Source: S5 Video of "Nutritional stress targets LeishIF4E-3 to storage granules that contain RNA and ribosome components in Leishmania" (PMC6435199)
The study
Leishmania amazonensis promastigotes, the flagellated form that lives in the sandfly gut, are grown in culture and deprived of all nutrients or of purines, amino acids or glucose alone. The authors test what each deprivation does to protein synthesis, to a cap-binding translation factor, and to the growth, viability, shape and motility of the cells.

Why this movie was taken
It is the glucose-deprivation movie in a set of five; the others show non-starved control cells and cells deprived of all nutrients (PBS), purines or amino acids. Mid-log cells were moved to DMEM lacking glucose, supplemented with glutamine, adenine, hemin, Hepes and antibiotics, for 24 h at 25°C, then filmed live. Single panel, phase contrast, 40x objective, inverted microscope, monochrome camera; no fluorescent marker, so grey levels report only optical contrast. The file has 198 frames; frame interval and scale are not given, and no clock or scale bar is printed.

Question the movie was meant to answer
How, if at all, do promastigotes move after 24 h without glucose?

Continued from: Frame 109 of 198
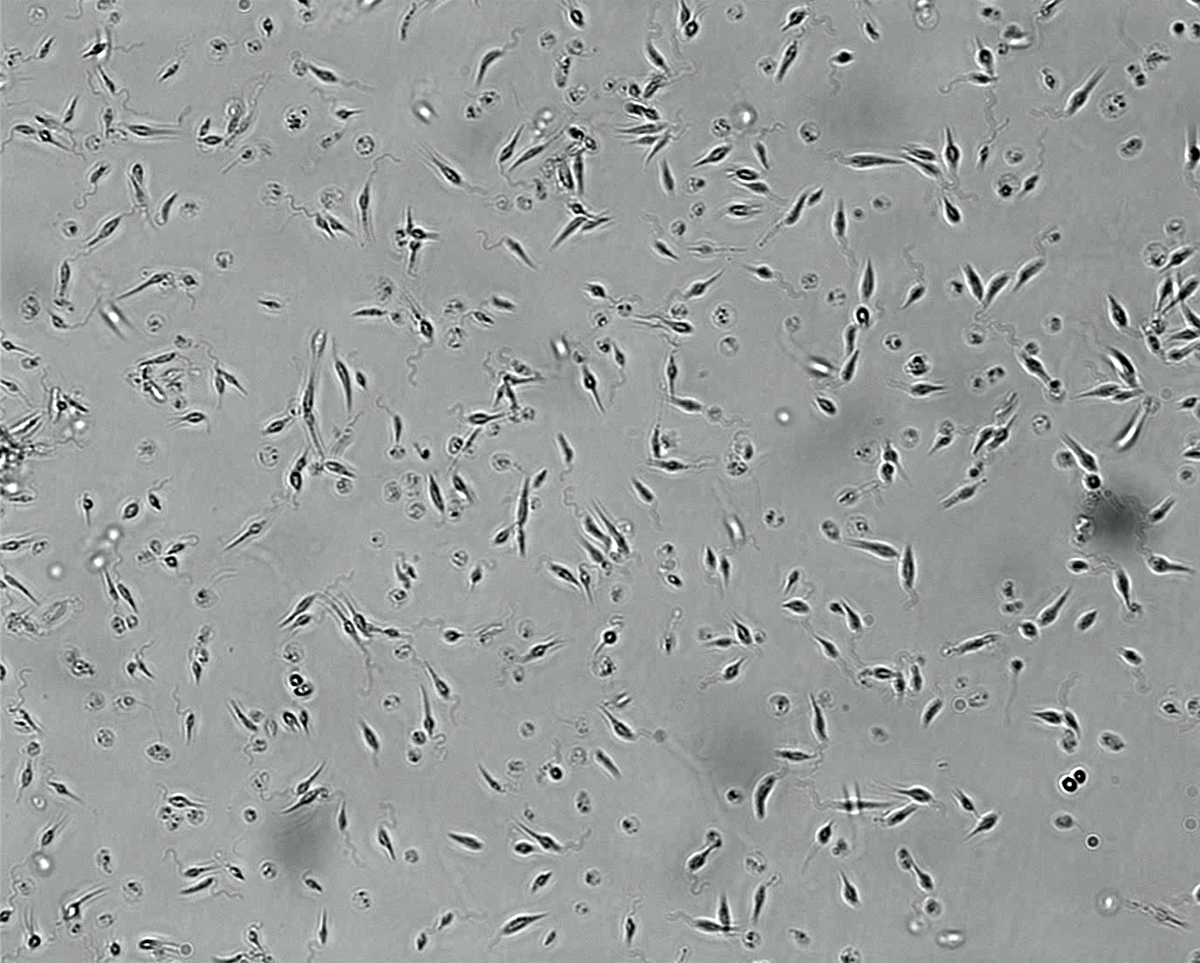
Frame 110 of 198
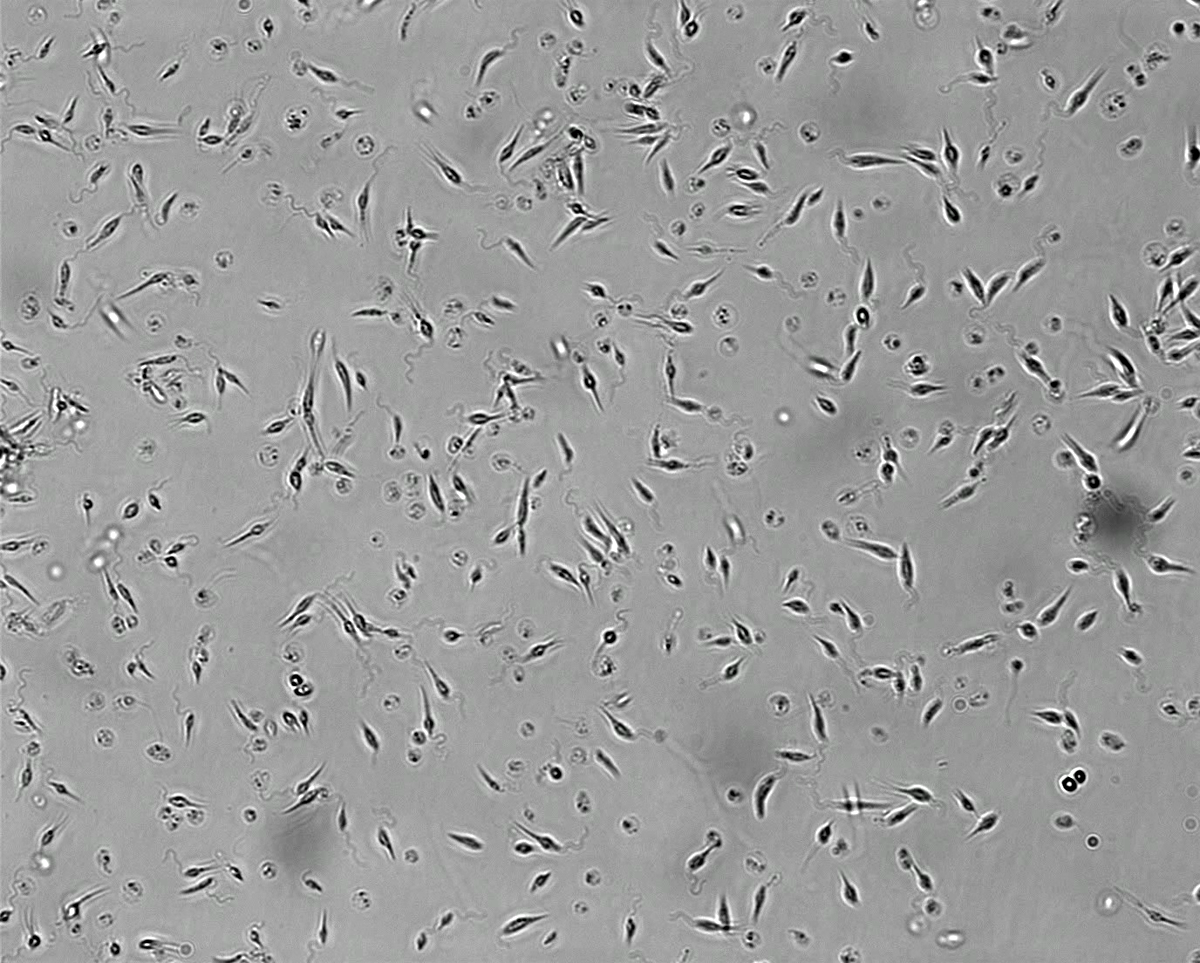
The starved promastigotes make no visible swimming progress over this single frame step, but flagellar bending continues. Near the lower-right corner, the beating cell is a distinct spindle again, and its flagellum, folded back two frames ago, now points forward almost straight. A change this large within two frames supports the reading that the earlier smear was partly real movement. The flagellum on the group of parallel cells is also redrawn, and others shift their crests slightly.

The cell left of the chain continues tipping back from nearly horizontal to a steeper diagonal without leaving its place, while the cells just below it hold their angles. Flagellar force against a hold fits, as does thermal rotation of a loosely held cell. In the left-edge cluster, the long flagellum's far part sits slightly lower, with its crest and down-turned tip kept. One short step cannot separate adhesion from weak beating, but it does show that some cells beat without moving off.

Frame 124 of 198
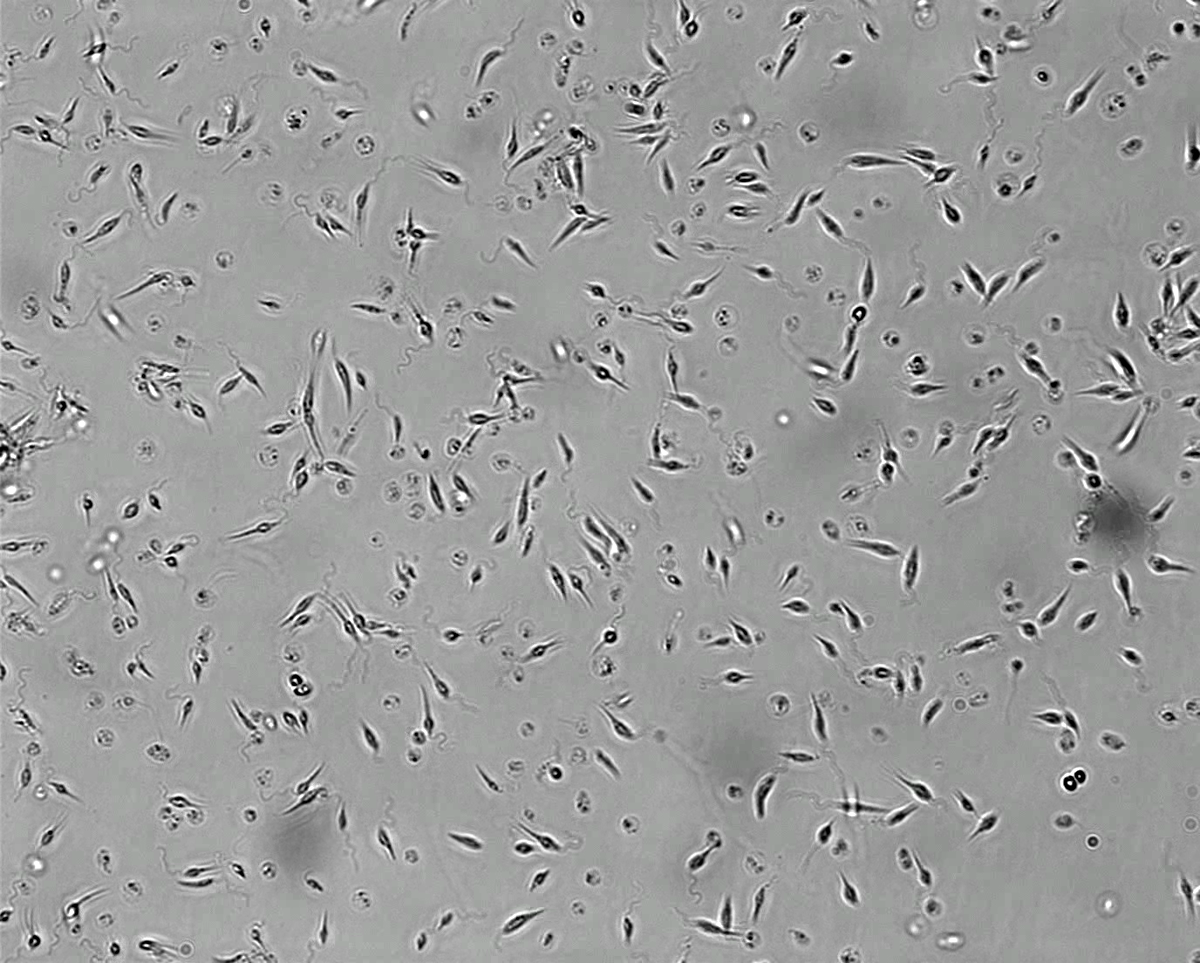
Several starved promastigotes make sizeable turns, each at its own time, but none swims away. Near the lower-right corner, the beating cell swings steadily from a shallow diagonal to nearly upright. It leads with a flagellum that reaches out almost straight and then hooks again, while its rear stays beside the neighbour at the edge. It can be followed throughout, so it pivoted rather than glided off. The chain's end cell stays upright for about the first half, then drops to a shallow diagonal while its partners hold. Below the chain, the spindle goes gradually from upright to diagonal, its wavy flagellum reaching the tip of the next cell; that contact could be a tether.

Turning in place is what the trypanosomatid base-to-tip beat does. In ATP-reactivated Leishmania, this beat rotates cells about a point with no travel (PMC5110981). The movie does not show wave direction, so this is only a candidate, alongside an ordinary beat in anchored cells. Thermal rotation remains possible for the gradual turns.

Most other bodies keep their positions, but thin flagella, including the one beside the star-shaped cluster, continue to curl and open over still bodies.

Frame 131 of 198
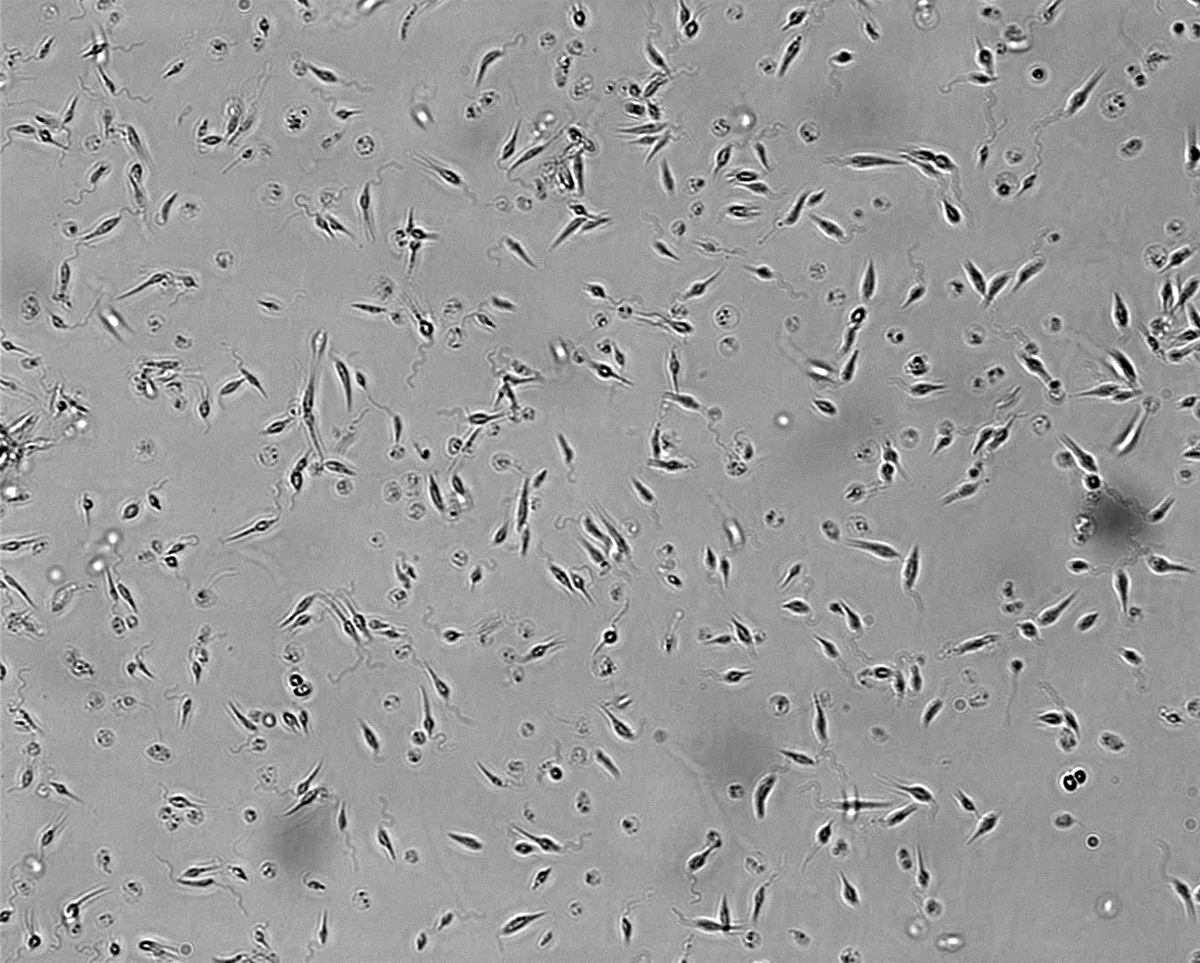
The starved promastigotes still turn without travelling, and one supposed tether proves not to be lasting. Below the chain, the spindle tips further from its diagonal to nearly level, then part of the way back. As it tips, its flagellum comes off the tip of the next cell, lies almost level, and then curls upward near its base. The first part is mostly the whole cell turning; the curl afterwards is a change in the flagellum itself, so its dynein is probably active. The flagellum either overlapped the neighbour or was held only briefly.

The cell left of the chain rises gradually from a shallow diagonal toward upright, slowly enough to fit thermal rotation as well as weak beating. Near the lower-right corner, the beating cell rocks slightly beside the edge, with a flagellum that bends differently in successive frames. The flagella beside and below the star-shaped cluster also change shape over still bodies, while the thick hooked one on the close pair stays fixed. Absence of travel, with bending in many cells, remains the main pattern.

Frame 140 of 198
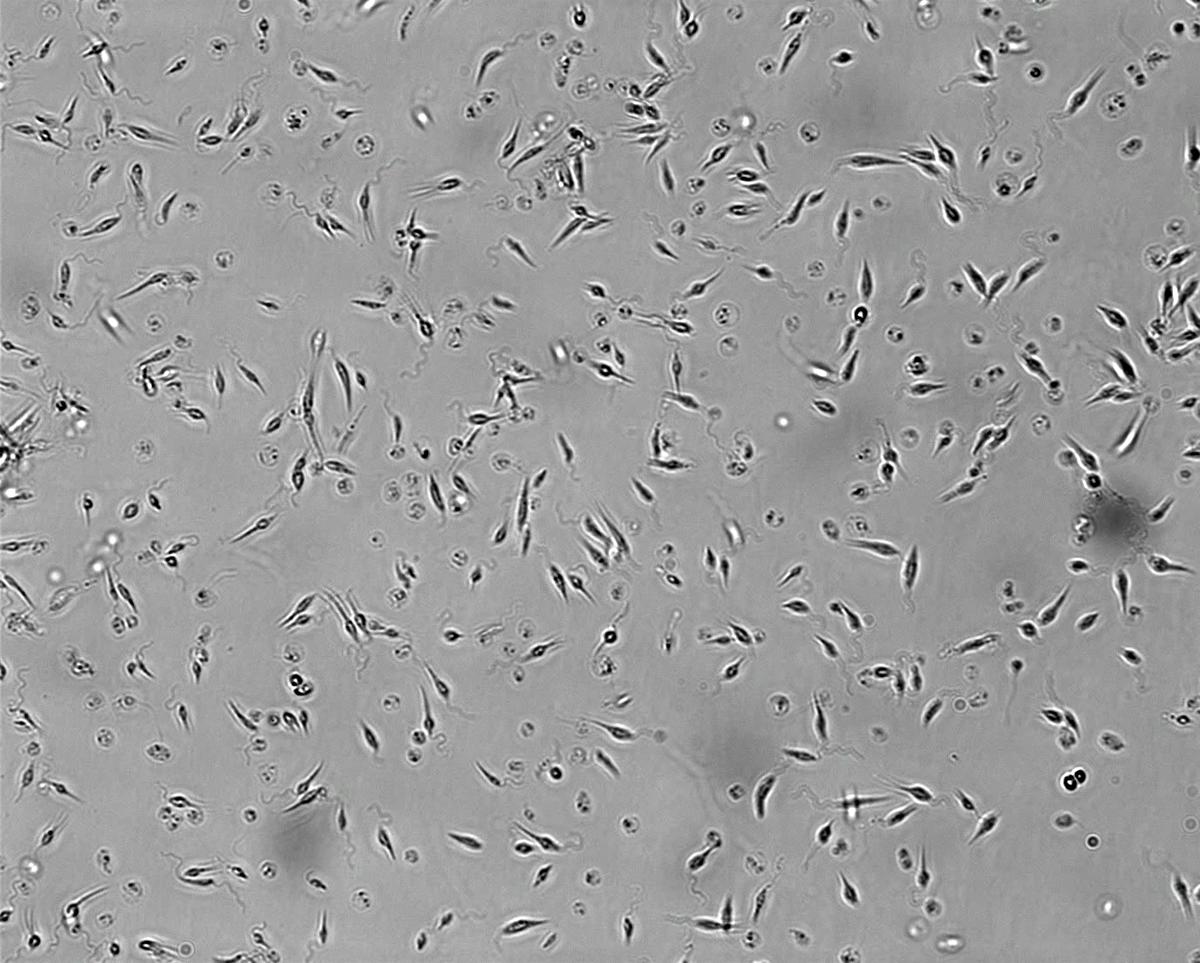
Several starved promastigotes turn at their sites, in brief bursts or slow leans, and none swims away. The isolated cell above the star-shaped cluster makes the quick one: over a few frames it swings from a diagonal through horizontal to a slight opposite slope, then rests while its neighbours hold. Its pale posterior sweeps most, and its flagellar end stays in place with the flagellum re-bending beside it. Soon afterward, the spindle below the chain snaps from diagonal to upright in about two frames. Fast single-cell turns followed by rest fit bursts of dynein-driven bending in cells held near the front, though no wave is resolved.

To the lower left of the star-shaped cluster, one cell of an inverted-V pair rotates from diagonal to upright over the first few frames, and the pair opens. The partners were therefore only loosely in contact, which weakens mutual adhesion as a restraint for this pair; they still do not travel. The chain's end cell also stands up again.

In the left-edge cluster, the long flagellum reappears with a raised crest and down-turned tip, but it is seen too rarely to tell a fixed bend from a recurring one.

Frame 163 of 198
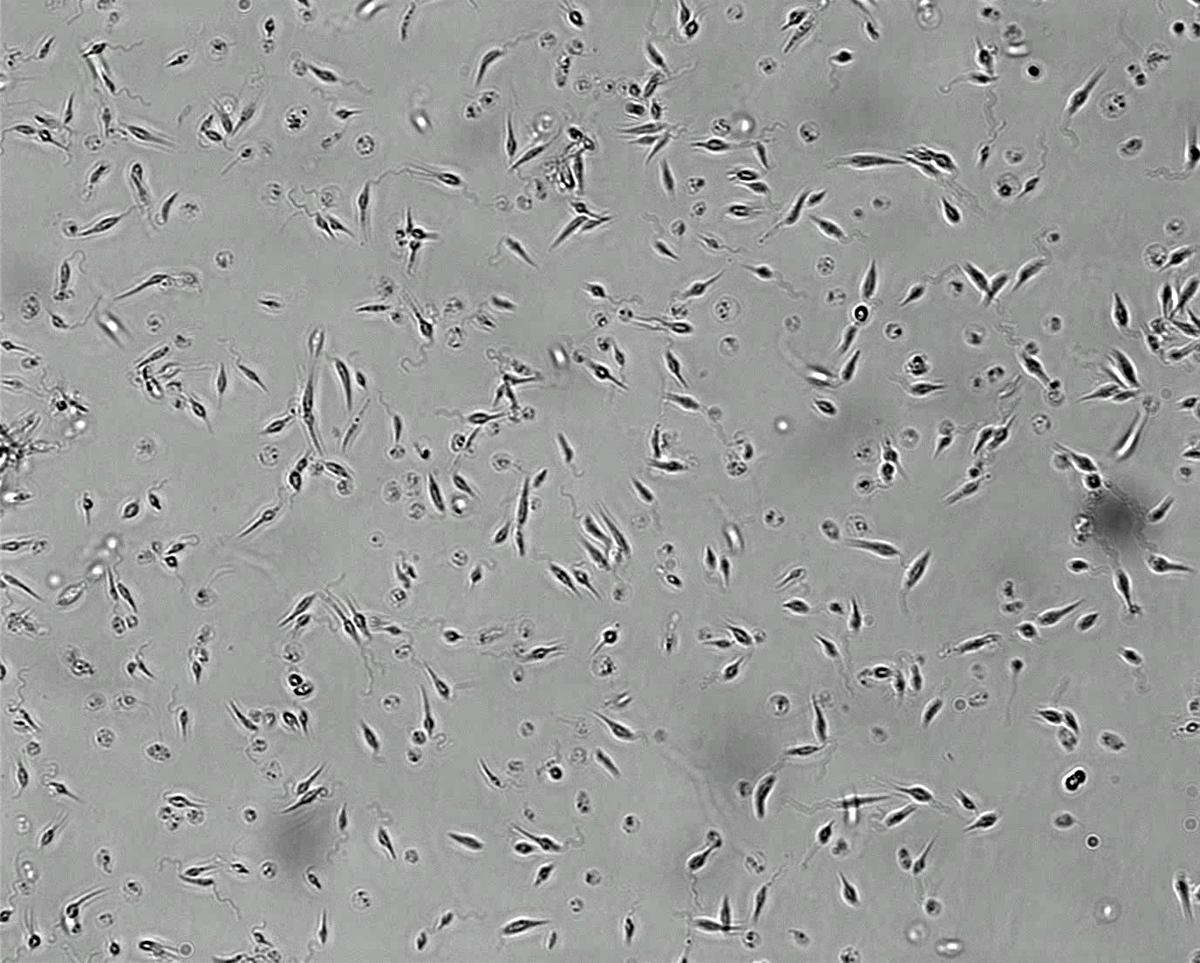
The starved promastigotes still reorient at fixed sites, each at its own time, and none swims away. The cell beside the crowded right edge goes from diagonal to upright early in the interval, then largely holds that angle. The spindle below the chain does the reverse: it stays near upright for most of the interval, swings to nearly horizontal within a few frames, then settles on a diagonal. The chain's end cell drops, rises and drops again while its partners stay put. The isolated cell above the star-shaped cluster turns from its slight opposite slope back past horizontal in steps. These unmatched turns again argue against flow and fit bursts of flagellar bending in held cells, with thermal rotation still possible for the slower ones.

Flagella keep changing on cells that do not turn. Beside the V-shaped pair, one uncurls from upright and lies out toward the pair while its body stays fixed. The one near the lower-right corner continues to beat, bending anew at almost every frame as its cell rocks. Complete energy exhaustion is therefore unlikely in these cells, and their failure to travel needs another cause as well, such as attachment or too weak or irregular a beat.

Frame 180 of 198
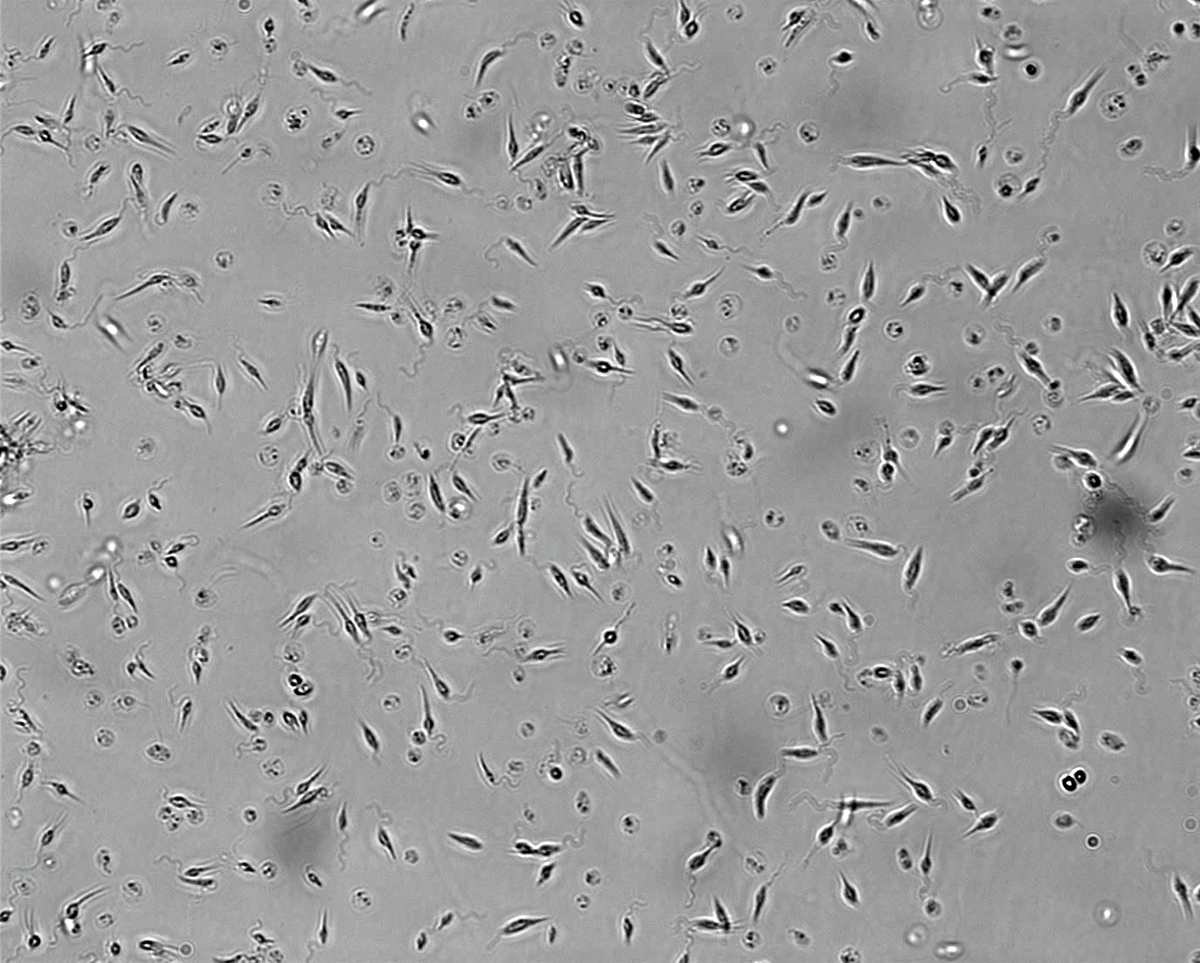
The starved promastigotes still turn without travelling, and the clearest turn now is a slow one. The spindle below the chain rotates steadily from its diagonal through upright to a slight lean the other way. Its wavy flagellum swings round with it, from one side to below the body, while the body's flagellar end moves least. A hold on the flagellar side would fit. Because the turn is gradual, thermal rotation explains it about as well as weak beating, so turning alone is not proof of remaining ATP.

Shape change in the flagella is the better evidence. An upright cell beside the star-shaped cluster leans over and comes back while its long flagellum arches to a new position above it. Near the lower-right corner, the beating cell's flagellum straightens, hooks and reopens as its body rocks. The one beside the star-shaped cluster curls under its still body. The isolated cell above that cluster, in contrast, hardly turns at all. In the left-edge cluster, the long flagellum is too faint to read. Sustained propulsion remains absent, although many axonemes are evidently still bending.

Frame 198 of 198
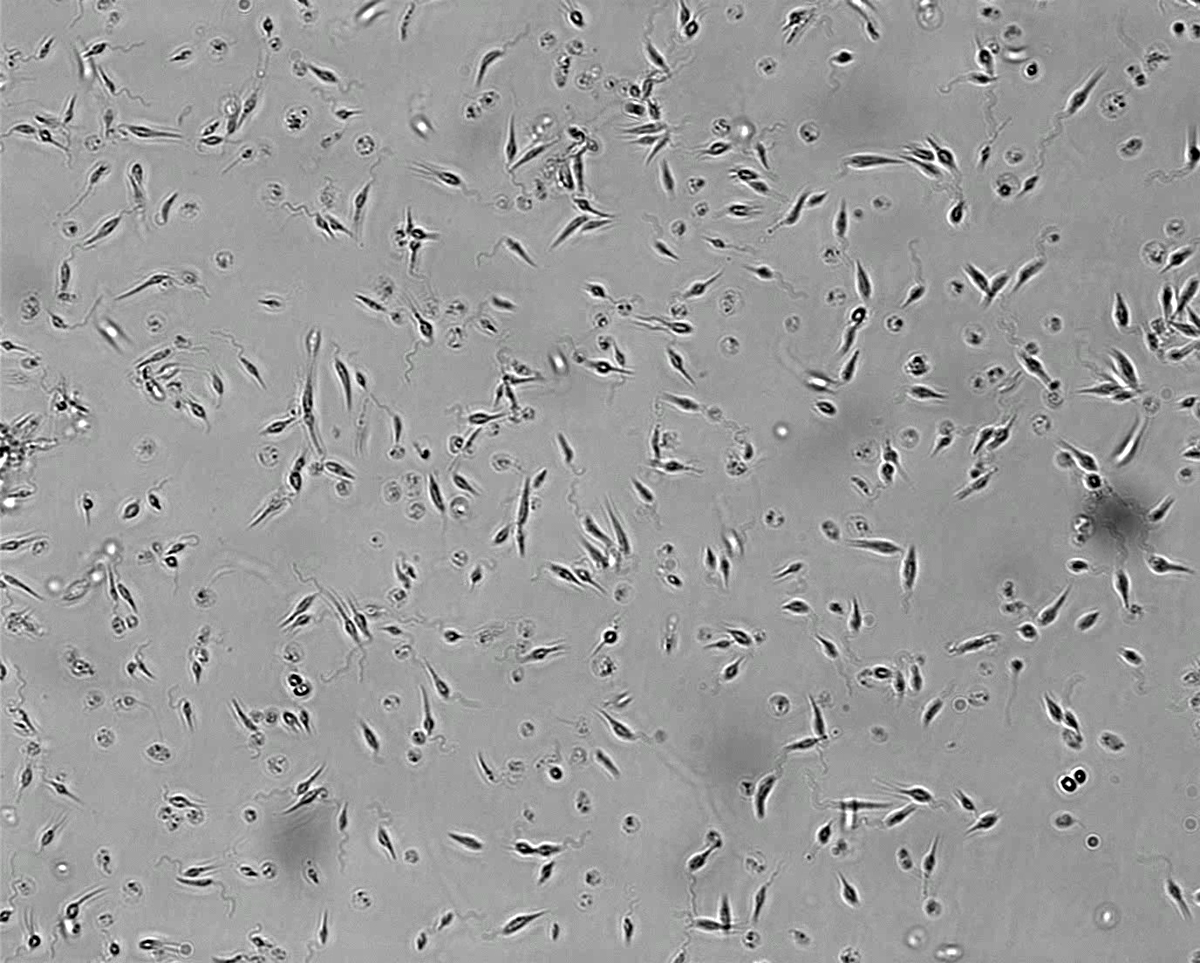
The starved promastigotes end the movie as they began, bending flagella and turning on the spot without swimming. Beside the V-shaped pair in the upper right, a spindle lifts its long flagellum from nearly level to upright in the first few frames. The flagellum then folds into a hook, straightens and hooks again at the tip, while the body keeps its angle to within a few degrees. Only bending inside the flagellum explains that, so this axoneme is active, though slow and irregular. The spindle below the chain rocks to a lean and back, and the chain's end cell drops and then rises late.

Over the whole movie, two or three spindles have crept by roughly one to two body lengths, but rounded, apparently inert bodies drift nearly as far, so the creep need not be swimming.

After 24 h without glucose, this field therefore shows preserved shape in many cells, flexing flagella on many of them, and no effective travel. The remaining fuels probably still support dynein. Weak or uncoordinated beating, attachment and damage could each prevent propulsion, and attributing the loss to glucose requires comparison with fed cells.

